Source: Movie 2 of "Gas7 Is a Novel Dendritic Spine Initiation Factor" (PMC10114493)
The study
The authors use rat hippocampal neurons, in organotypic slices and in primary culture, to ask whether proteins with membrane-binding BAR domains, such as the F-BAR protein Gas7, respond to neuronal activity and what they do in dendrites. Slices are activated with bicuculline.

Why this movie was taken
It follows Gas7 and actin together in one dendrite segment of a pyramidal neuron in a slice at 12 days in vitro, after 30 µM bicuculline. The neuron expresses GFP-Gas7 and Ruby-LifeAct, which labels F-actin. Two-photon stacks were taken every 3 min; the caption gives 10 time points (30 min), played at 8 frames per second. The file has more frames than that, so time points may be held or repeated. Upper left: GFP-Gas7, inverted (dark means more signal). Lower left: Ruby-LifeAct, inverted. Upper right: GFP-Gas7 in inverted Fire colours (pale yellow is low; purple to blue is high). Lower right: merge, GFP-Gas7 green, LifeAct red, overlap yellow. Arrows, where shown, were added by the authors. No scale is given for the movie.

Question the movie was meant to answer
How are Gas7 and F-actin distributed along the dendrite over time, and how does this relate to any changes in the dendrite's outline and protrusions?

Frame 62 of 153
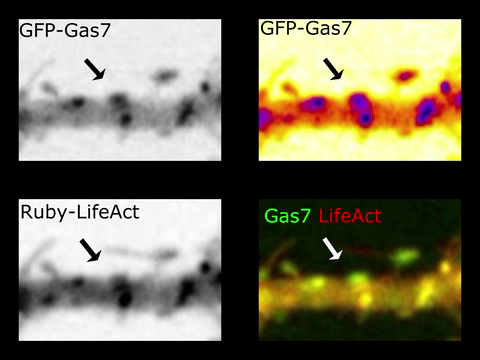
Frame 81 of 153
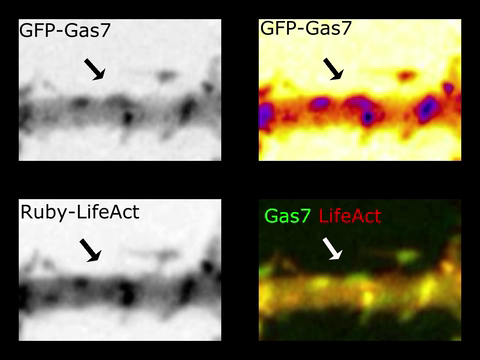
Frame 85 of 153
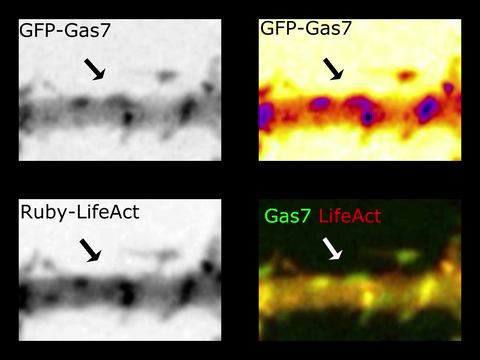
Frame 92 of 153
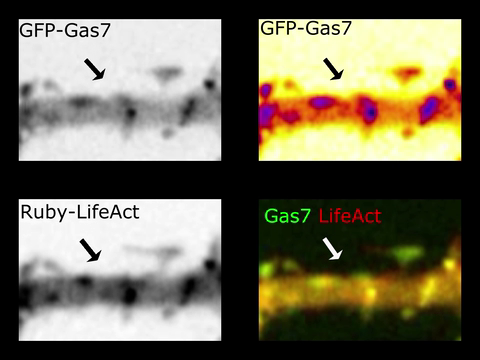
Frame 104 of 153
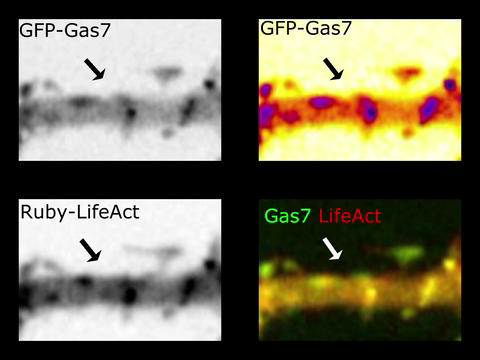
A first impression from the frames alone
F-actin beneath the patch peaks one time point after Gas7, yet the membrane flattens. Seen: Gas7 is strongest in the bulge at frame 62. At 79-85 the bulge has flattened while LifeAct forms a dense second lobe from the core toward the membrane, and by 92 that lobe is gone. Inference: Gas7 may recruit actin assembly with a delay of minutes, but this actin may pull, cap or take up the patch instead of pushing it out. An actin-linked retraction or endocytic event is an alternative to a failed protrusion. With 3-min sampling the lag rests on one interval.

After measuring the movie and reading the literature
No actin delay behind Gas7 patch established
At one bump on one dendrite, an actin-rich spot is clearest as the Gas7-rich bump flattens, but the spot was already there when Gas7 peaked, and timing tests able to see a three-minute delay do not find one.

The limits come first. This is one patch on one dendrite with ten time points 3 min apart, shown as a maximum projection. Depth, force, endocytosis and delays shorter than 3 min cannot be tested.

The question is whether a Gas7-rich bump calls in actin minutes later, and whether that actin flattens the membrane. Part of the description is seen. At the fifth time point the outline bulges and Gas7 reaches 1.8 times shaft level; at the sixth the bulge falls from 8.9 to 5.7 px, near its earlier level, while a distinct LifeAct lobe lies between the bright core and the membrane. By the seventh it is no longer a separate maximum.

The order is not as described. The lobe is already separate at the fourth and fifth time points (1.33 and 1.41, against 1.49 at the sixth) and shows in the published 33-min panel. Its gain from fifth to sixth is about what an ordinary shaft box changes in one interval. Meanwhile the Gas7 maximum shifts inward onto it.

Timing tests disagree in one respect, and this counts against my reading. With the shaft held still, the patch leans actin-later (asymmetry 0.16, above all 55 comparison windows), and a hand-tracked patch correlates best at one step later. Yet the correlation peaks at zero lag in 8 of 8 alignment schemes. Four of those schemes recover a synthetic one-step delay; with the patch window itself aligned, the synthetic delay gives 0.78 and the data -0.02, and with the shaft 0.63 against 0.16. A core-aligned test I first relied on proved weak under the same control. At other places, zero lag is best in 5 of 7 tracked sites in this movie, including the patch among the seven, and in 17 of 18 clusters in Movie 3, although 11 of those 18 lean weakly actin-later. So a full 3-min lag is unlikely here; a shorter one is open.

The pulling or uptake idea is untested, and the one comparison available speaks against it: the lobe is as bright at the tenth time point beside a standing filopodium.

The paper reports slight F-actin enrichment in this proto-protrusion, and its figure omits the two time points in which the bump relaxes (by inference). The nearest mechanism opened is the ArhGAP44 study, where dendritic actin patches precede filopodia and myosin pulls the membrane inward. What remains new is only one undescribed relaxation before a filopodium.

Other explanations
1. Gas7 recruits actin with a delay of minutes (about 0.13 here). For: +0.16 shaft-aligned asymmetry, tracked patch best at +1, T6 is the first-episode LifeAct maximum, and Gas7 raises N-WASP clustering while actin clustering needs Arp2/3 (Fig. 6). Against: lobe precedes the Gas7 peak; lag 0 best in 8 of 8 schemes; 1 of 18 clusters in Movie 3.

2. Actin or actomyosin pulls in or takes up the patch (about 0.07). For: flattening and inward shift coincide with the lobe. Against: a lobe is equally bright at T10 beside a standing filopodium (1 flattening, 1 protrusion). Untested: no myosin, tension or endocytic marker.

3. Depth, rotation or focus change in a maximum projection as sole cause (about 0.10). For: drift of about 17 px, the core shifts against the shaft, streaks in published panels. Against: shaft brightness stable, bulge in both channels. Not testable without stacks.

4. Channel offset or bleaching: rejected; offset at most 0.6 px, shaft medians 102-117 and 146-159.

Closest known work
Nearest on the site, PMC10114493 (opened): same movie; Gas7 cluster with slight F-actin enrichment before the filopodium. Left over: the undescribed relaxation of the bump at 36-39 min, in 1 event.

Nearest on the mechanism, PMC4381785 (opened, passages): dendritic actin patches precede 89% of exploratory filopodia; myosin II pulls patch membrane inward and recruits ArhGAP44, limiting initiation. Same: actin at a site not yet protruding. Differs: actin first, another BAR protein, forces tested.

PMC6802115 (opened, passages): GAS7 sheets at ruffles and phagocytic cups. Differs: not neurons; no Gas7-to-actin lag in passages read.

PMC12864879 (not opened; abstract opening): curvature, FBP17/N-WASP clusters, then actin nucleation, reconstituted.

PMC2682576 (not opened; abstract opening): membrane or actin first, with the IRSp53 I-BAR domain.

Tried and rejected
- Extra time resolution: each time point is a hold of about 15 frames.
- Bleaching and channel offset: rejected.
- LifeAct clipping: present; repeated with merge red, same lag.
- Tracked sites in Movie 2: best lag 0 in 5 of 7; core -1 (0.21, clipped); patch +1. Asymmetry leans actin-later in 4 of 7.
- Null windows: patch asymmetry exceeds 55 of 55 with shaft alignment, not with core alignment.
- Core-alignment result as decisive: withdrawn after the synthetic control; replaced by local-window alignment.
- Lower edge plus core alignment: discarded, it failed its synthetic control.
- Depth of the lobe: not testable.

